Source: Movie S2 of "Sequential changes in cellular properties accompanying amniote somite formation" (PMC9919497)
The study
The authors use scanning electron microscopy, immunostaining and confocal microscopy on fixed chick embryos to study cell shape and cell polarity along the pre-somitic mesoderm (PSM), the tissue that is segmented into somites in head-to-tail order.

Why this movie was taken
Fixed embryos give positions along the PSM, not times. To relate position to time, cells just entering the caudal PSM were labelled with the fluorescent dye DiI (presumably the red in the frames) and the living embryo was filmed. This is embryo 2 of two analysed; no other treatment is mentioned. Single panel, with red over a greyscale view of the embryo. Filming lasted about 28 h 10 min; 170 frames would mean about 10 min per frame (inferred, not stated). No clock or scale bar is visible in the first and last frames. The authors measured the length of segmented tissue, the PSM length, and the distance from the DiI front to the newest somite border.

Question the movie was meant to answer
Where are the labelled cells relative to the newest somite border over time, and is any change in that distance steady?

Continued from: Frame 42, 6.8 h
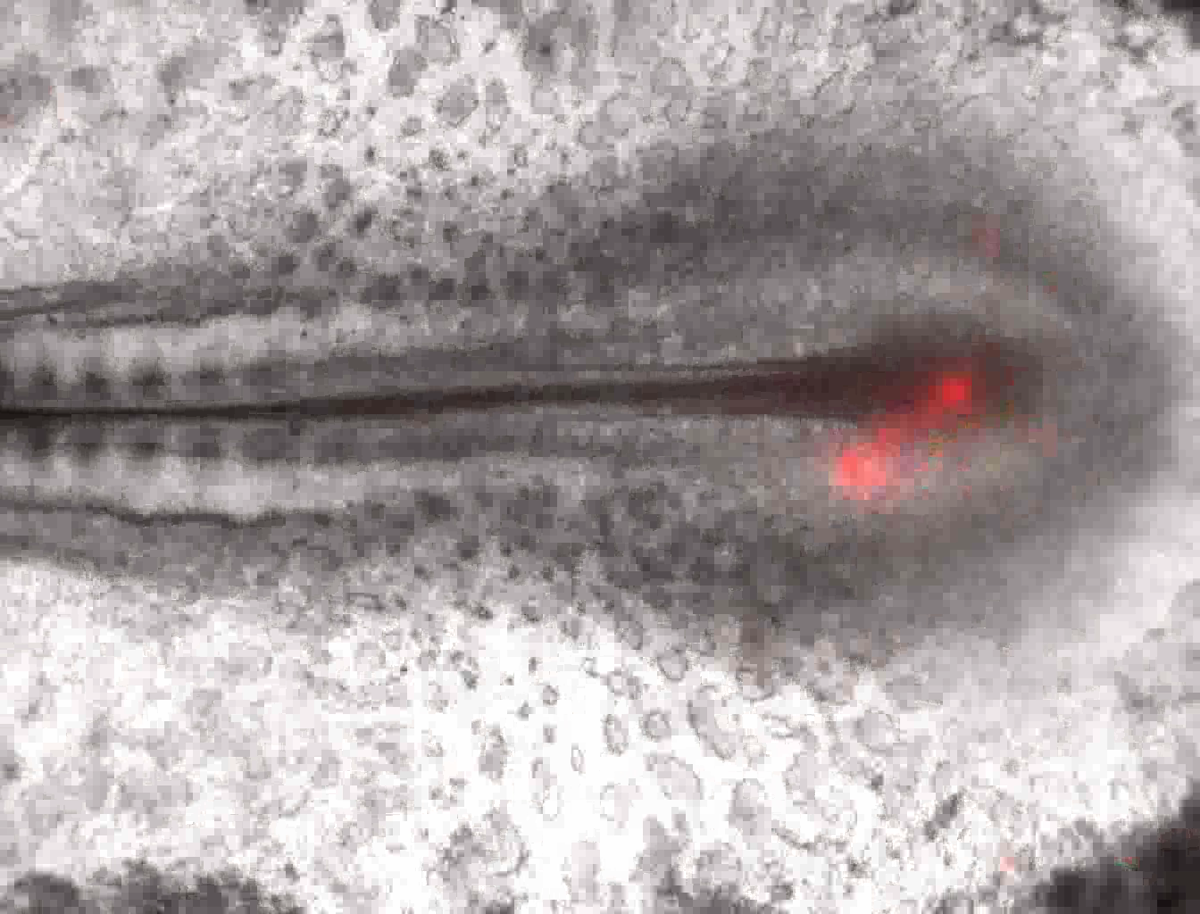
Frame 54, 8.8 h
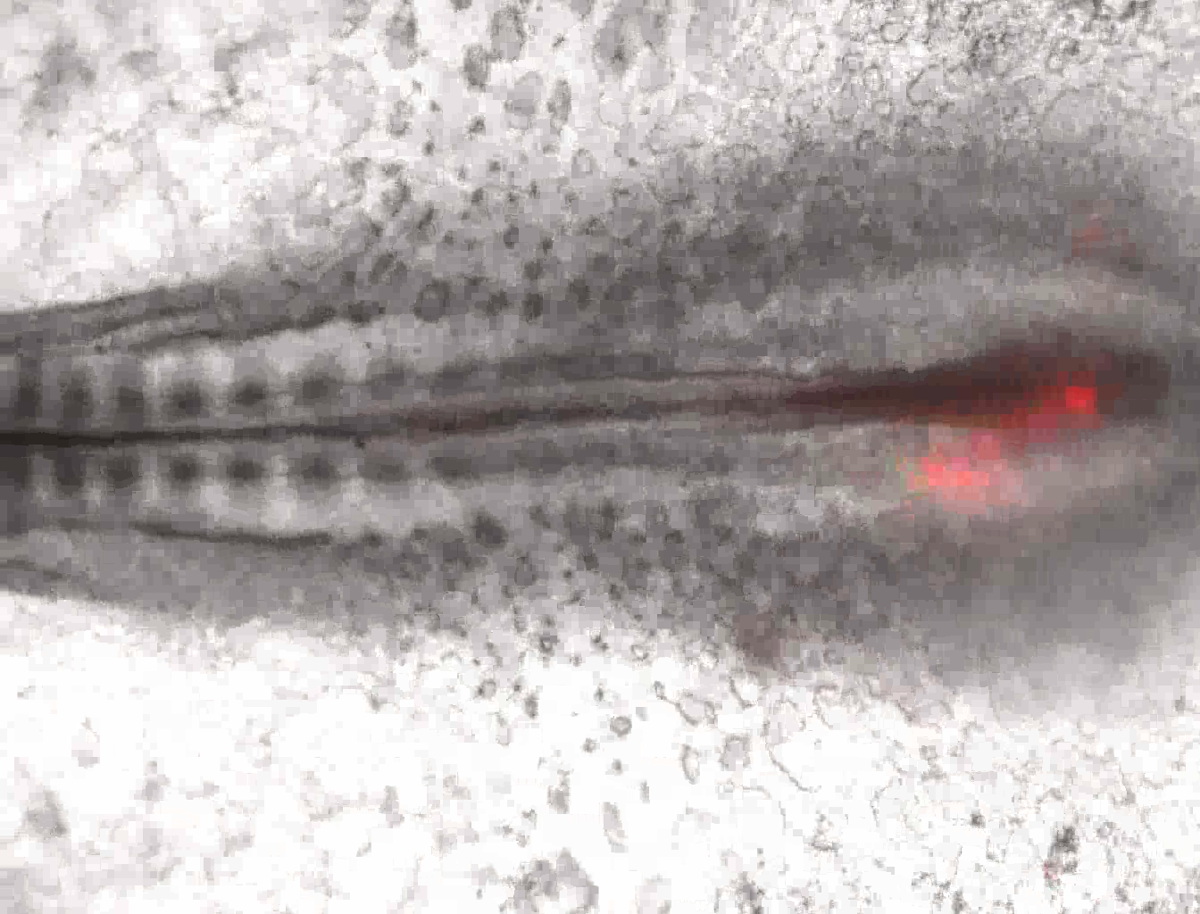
Segmentation now appears to be overtaking the lateral labelled cells, the first net approach in the movie. One to two more somite pairs have become distinct behind the last readable ones, close to the 1.3 expected in 2 h at a typical chick rate. The gap to the lateral DiI front shortens by roughly one somite length, although sharper contrast may exaggerate this.

The tail end keeps extending, so the midline cluster's gap shrinks less. That cluster travels steadily tailward with the end of the thick axial tissue and outruns both the lateral cluster and the small side group. The two main clusters end about a third farther apart along the axis. The somites move tailward only about half as far as the lateral cluster and a third as far as the midline cluster, so the axis is stretching most toward its tail end rather than drifting as a whole.

The bridge from the lateral cluster to the midline is dimmer but continuous, as stretching would produce. The lateral cluster's late patchiness is probably image compression; individual cells are not resolved, so cell mixing cannot be read from it.

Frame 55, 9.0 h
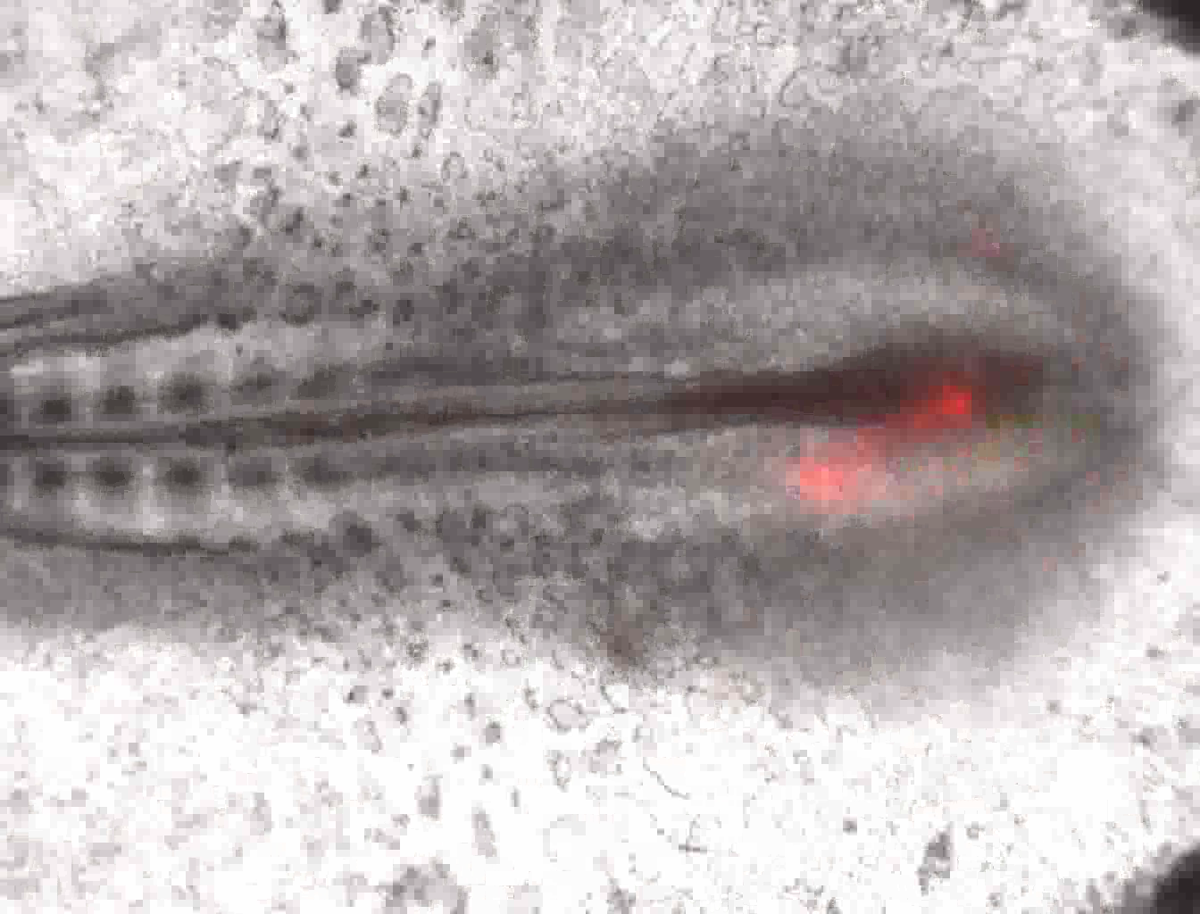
The embryo shows no new border over these roughly 10 minutes, about a ninth of a typical chick somite cycle, but its tail end still extends measurably. Somites, blood islands, the dim flank patch and both DiI clusters all shift headward, so the embryo was repositioned again. The shift falls smoothly from trunk to tail, so the caudal end gains nearly a tenth of a somite length on the somites. The last readable somite pair is the same one, and its gap to the lateral DiI front is unchanged or very slightly larger, so the approach seen by 8.8 h is neither extended nor clearly reversed.

The lateral cluster looks compact, and its bridge to the midline is continuous. Scattered faint specks around the tail are probably compression artefacts rather than dispersing cells. The midline cluster still lies just inside the end of the thick axial tissue, consistent with a place in the regressing streak or forming tail bud.

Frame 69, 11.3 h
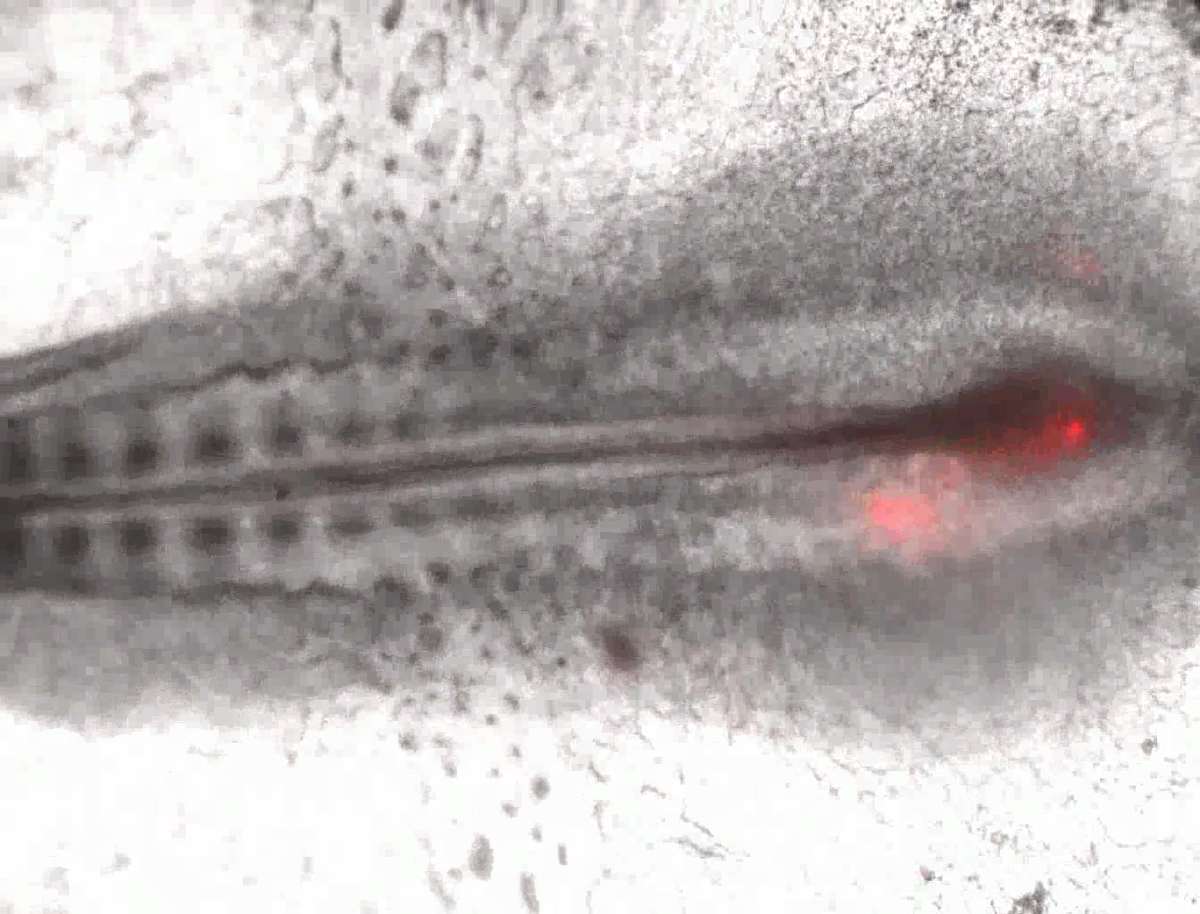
Segmentation is advancing only slightly faster than the tissue ahead of it elongates. About one more somite pair has become distinct, with another faint behind it, against roughly 1.5 expected. The stretch between a given somite and the lateral DiI cluster lengthens by nearly a tenth, cancelling over half of that gain. The lateral front is therefore perhaps a third of a somite length closer to the newest readable border, so the approach first seen by 8.8 h continues weakly.

The midline cluster moves steadily tailward and loses ground to no border; its gap even grows slightly. Its axial separation from the lateral cluster rises by about 40%, with only faint label between them. It stays at the tail end of dense axial tissue that now looks more club-shaped, probably a forming tail bud.

A midline speck slides tailward past neighbouring somites by roughly a quarter of a somite length or more. If embedded in axial tissue, it suggests the axial-paraxial sliding known from other chick work.

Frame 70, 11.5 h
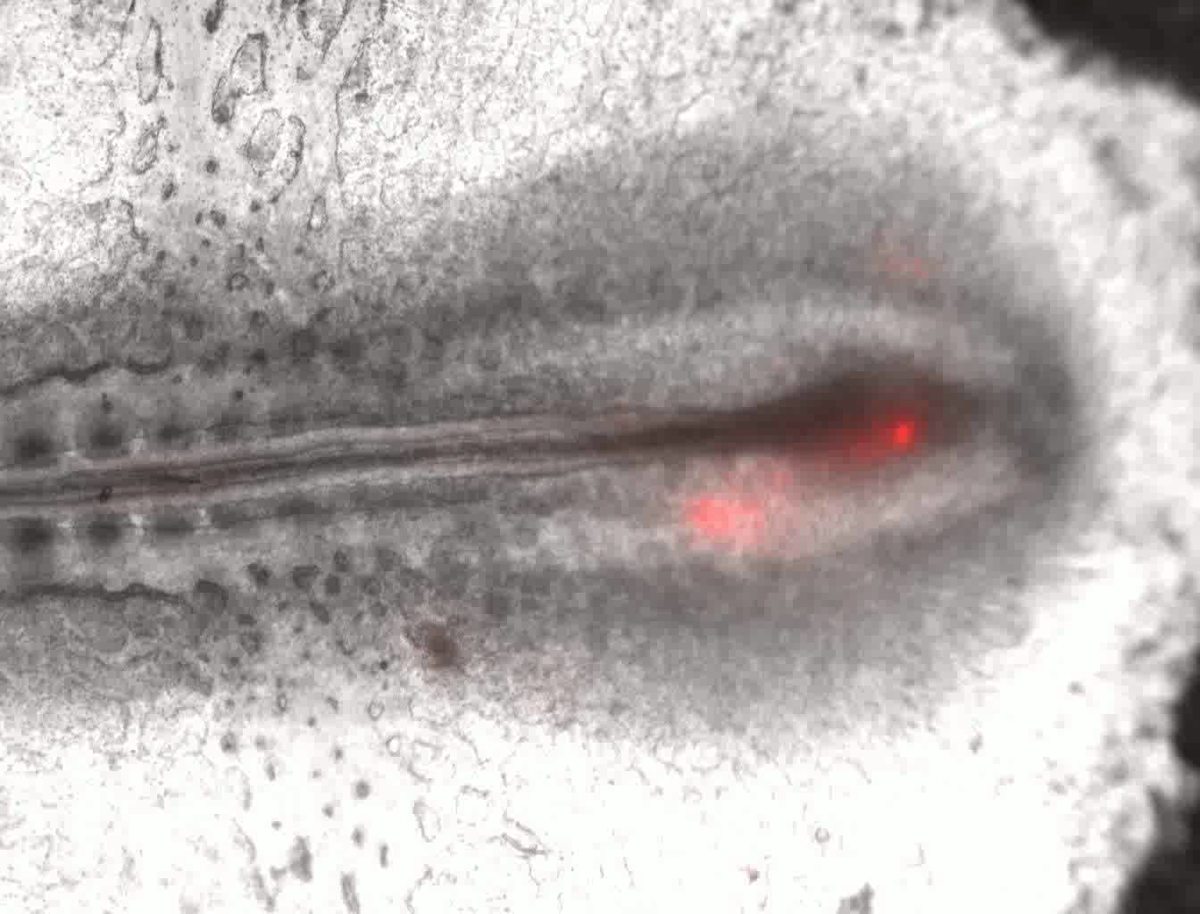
The axis keeps lengthening a little over these roughly 10 minutes, although the embryo was repositioned again. Somites, the flank patch, all DiI groups and the midline speck shift headward almost together, but the shift is graded, so the tail end and midline cluster gain about a tenth of a somite length on the last somites. The speck keeps its place beside the same somites, neither adding to nor weakening the sliding suggested at 11.3 h.

The faint pair noted then is now better defined, with a bright cleft behind its block on the DiI-labelled side. That border may be completing, but the whole image is sharper, so I would not count it as a step toward the label.

The dense axial tissue is still club-shaped in this sharper view, supporting a forming tail bud. The midline cluster lies just inside its end, separated from the dense caudal crescent by thinner tissue, while the lateral cluster remains in the flanking, probably PSM, tissue.

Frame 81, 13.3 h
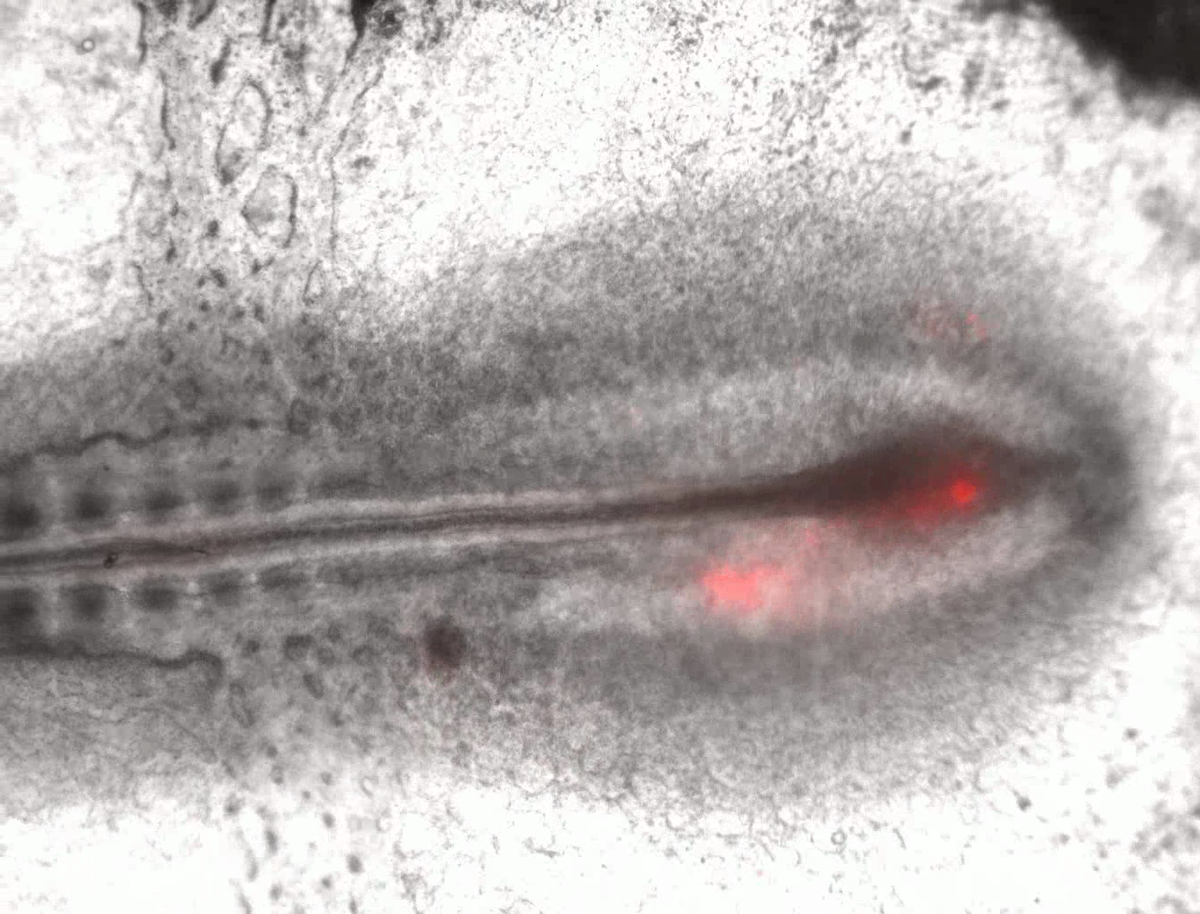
Segmentation is now gaining on the lateral labelled cells faster than the tissue between them lengthens. At least one somite pair has become distinct, with a fainter block behind it, against about 1.2 expected. The stretch from a given somite to the lateral DiI front still lengthens by about 6%, so the net approach is roughly half to one somite length, the uncertainty coming from which border counts as newest.

The midline cluster moves steadily tailward with the club-shaped axial tissue, and its axial separation from the lateral cluster grows by about a quarter. Its gap to the newest border hardly changes, as expected for cells in an advancing tail bud.

The midline speck slips tailward by about another third of a somite length, supporting axial-paraxial sliding.

The axis, vessels and labelled groups all shift sideways, but the dark flank patch stays put. It therefore does not belong to the axial or paraxial tissue and may lie in another layer or outside the embryo.

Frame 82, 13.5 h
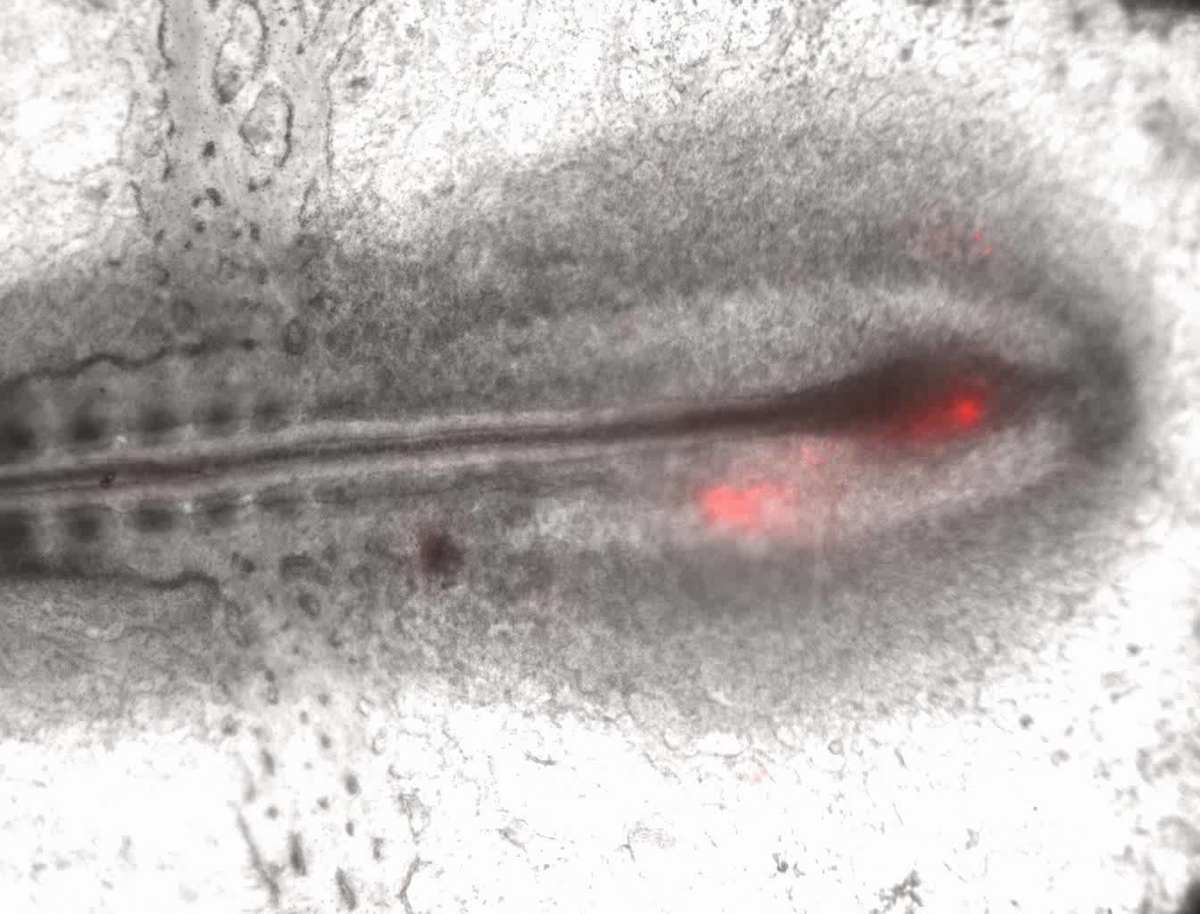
The embryo shows no new segmentation and a slight, graded elongation over these roughly 10 minutes. Nearly everything, including somites, extraembryonic vessels, all DiI groups and the midline speck, shifts sideways together, so the embryo was repositioned. Along the axis, the last somites and speck slip slightly headward, the lateral cluster less, and the midline cluster moves slightly tailward. That gains it about a tenth of a somite length on the somites. The change is small but smoothly graded from trunk to tail and matches the earlier short intervals, as expected if extension is strongest near the forming tail bud.

The faint block behind the last clear somites is somewhat better outlined on the DiI-labelled side, but I would not count a new border. The lateral cluster's gap to it is essentially unchanged.

The dark flank patch moves with the embryo this time, plus slightly toward the axis. It is therefore not dirt fixed in the optics, though its independent drift still suggests another layer or loose material.

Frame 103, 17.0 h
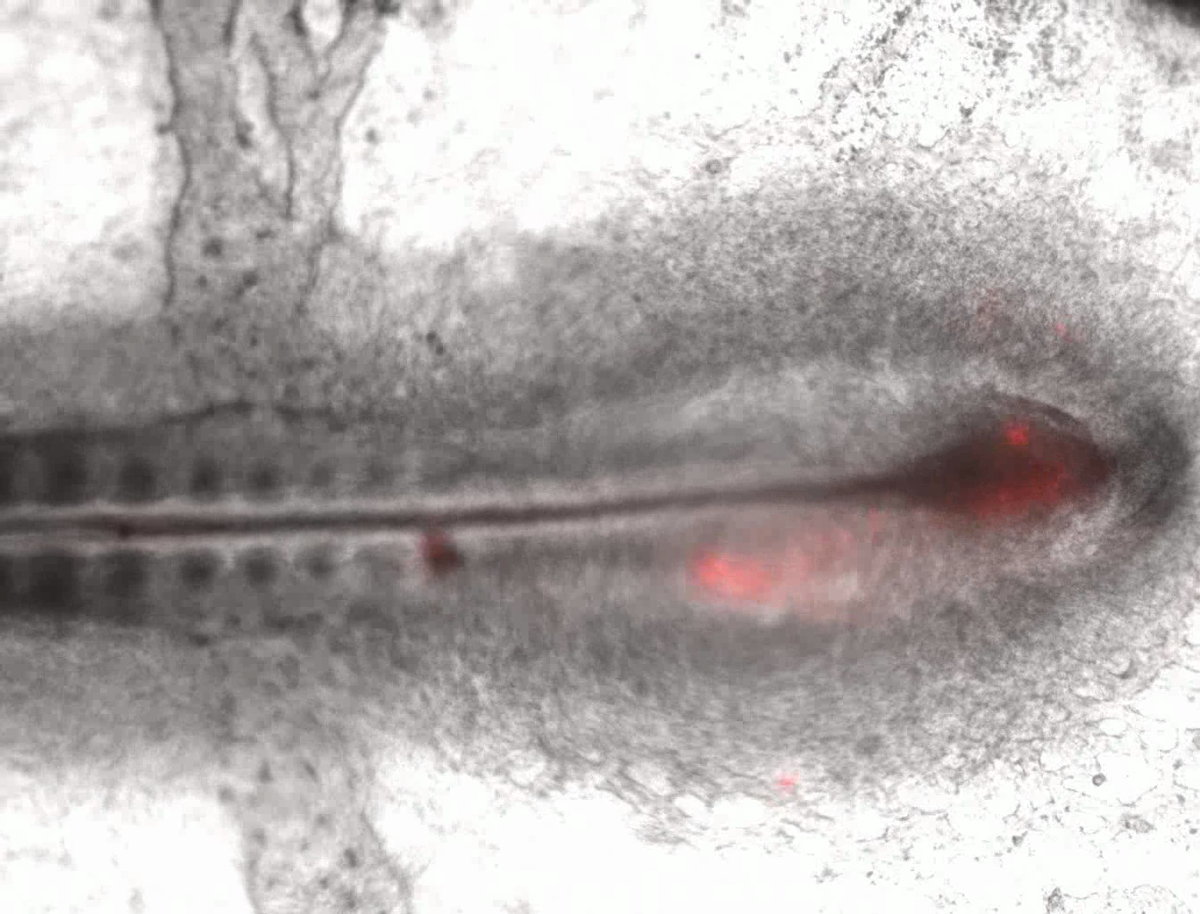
The tail bud is rounding up and extending, while labelled cells inside it change their arrangement. The midline DiI starts as a compact spot with a short headward streak that travels tailward with the bud. By about 15.3 h the label has spread along one flank and the caudal margin of the club-shaped tissue. A small bright remnant then stops advancing and keeps a fixed distance from the dark flank patch, so it is probably dye left on the support rather than a cell in the bud. Cell rearrangement may contribute to the spreading, but the bud's edge sharpens and a curved crease appears over it, so folding or tilting could also redistribute the label.

The lateral label stretches tailward into a faint trail while its front barely moves, probably reflecting continued PSM elongation. The two clusters end about a fifth farther apart along the axis. Segmentation keeps gaining: about one more somite pair is distinct, with a faint block behind it, and the gap to the lateral front shrinks by roughly one somite length. About 2.3 pairs were expected, but I cannot follow individual somites securely.

The dark flank patch stays put as the axis drifts toward it, so it is probably attached to the culture support, not another embryonic layer.

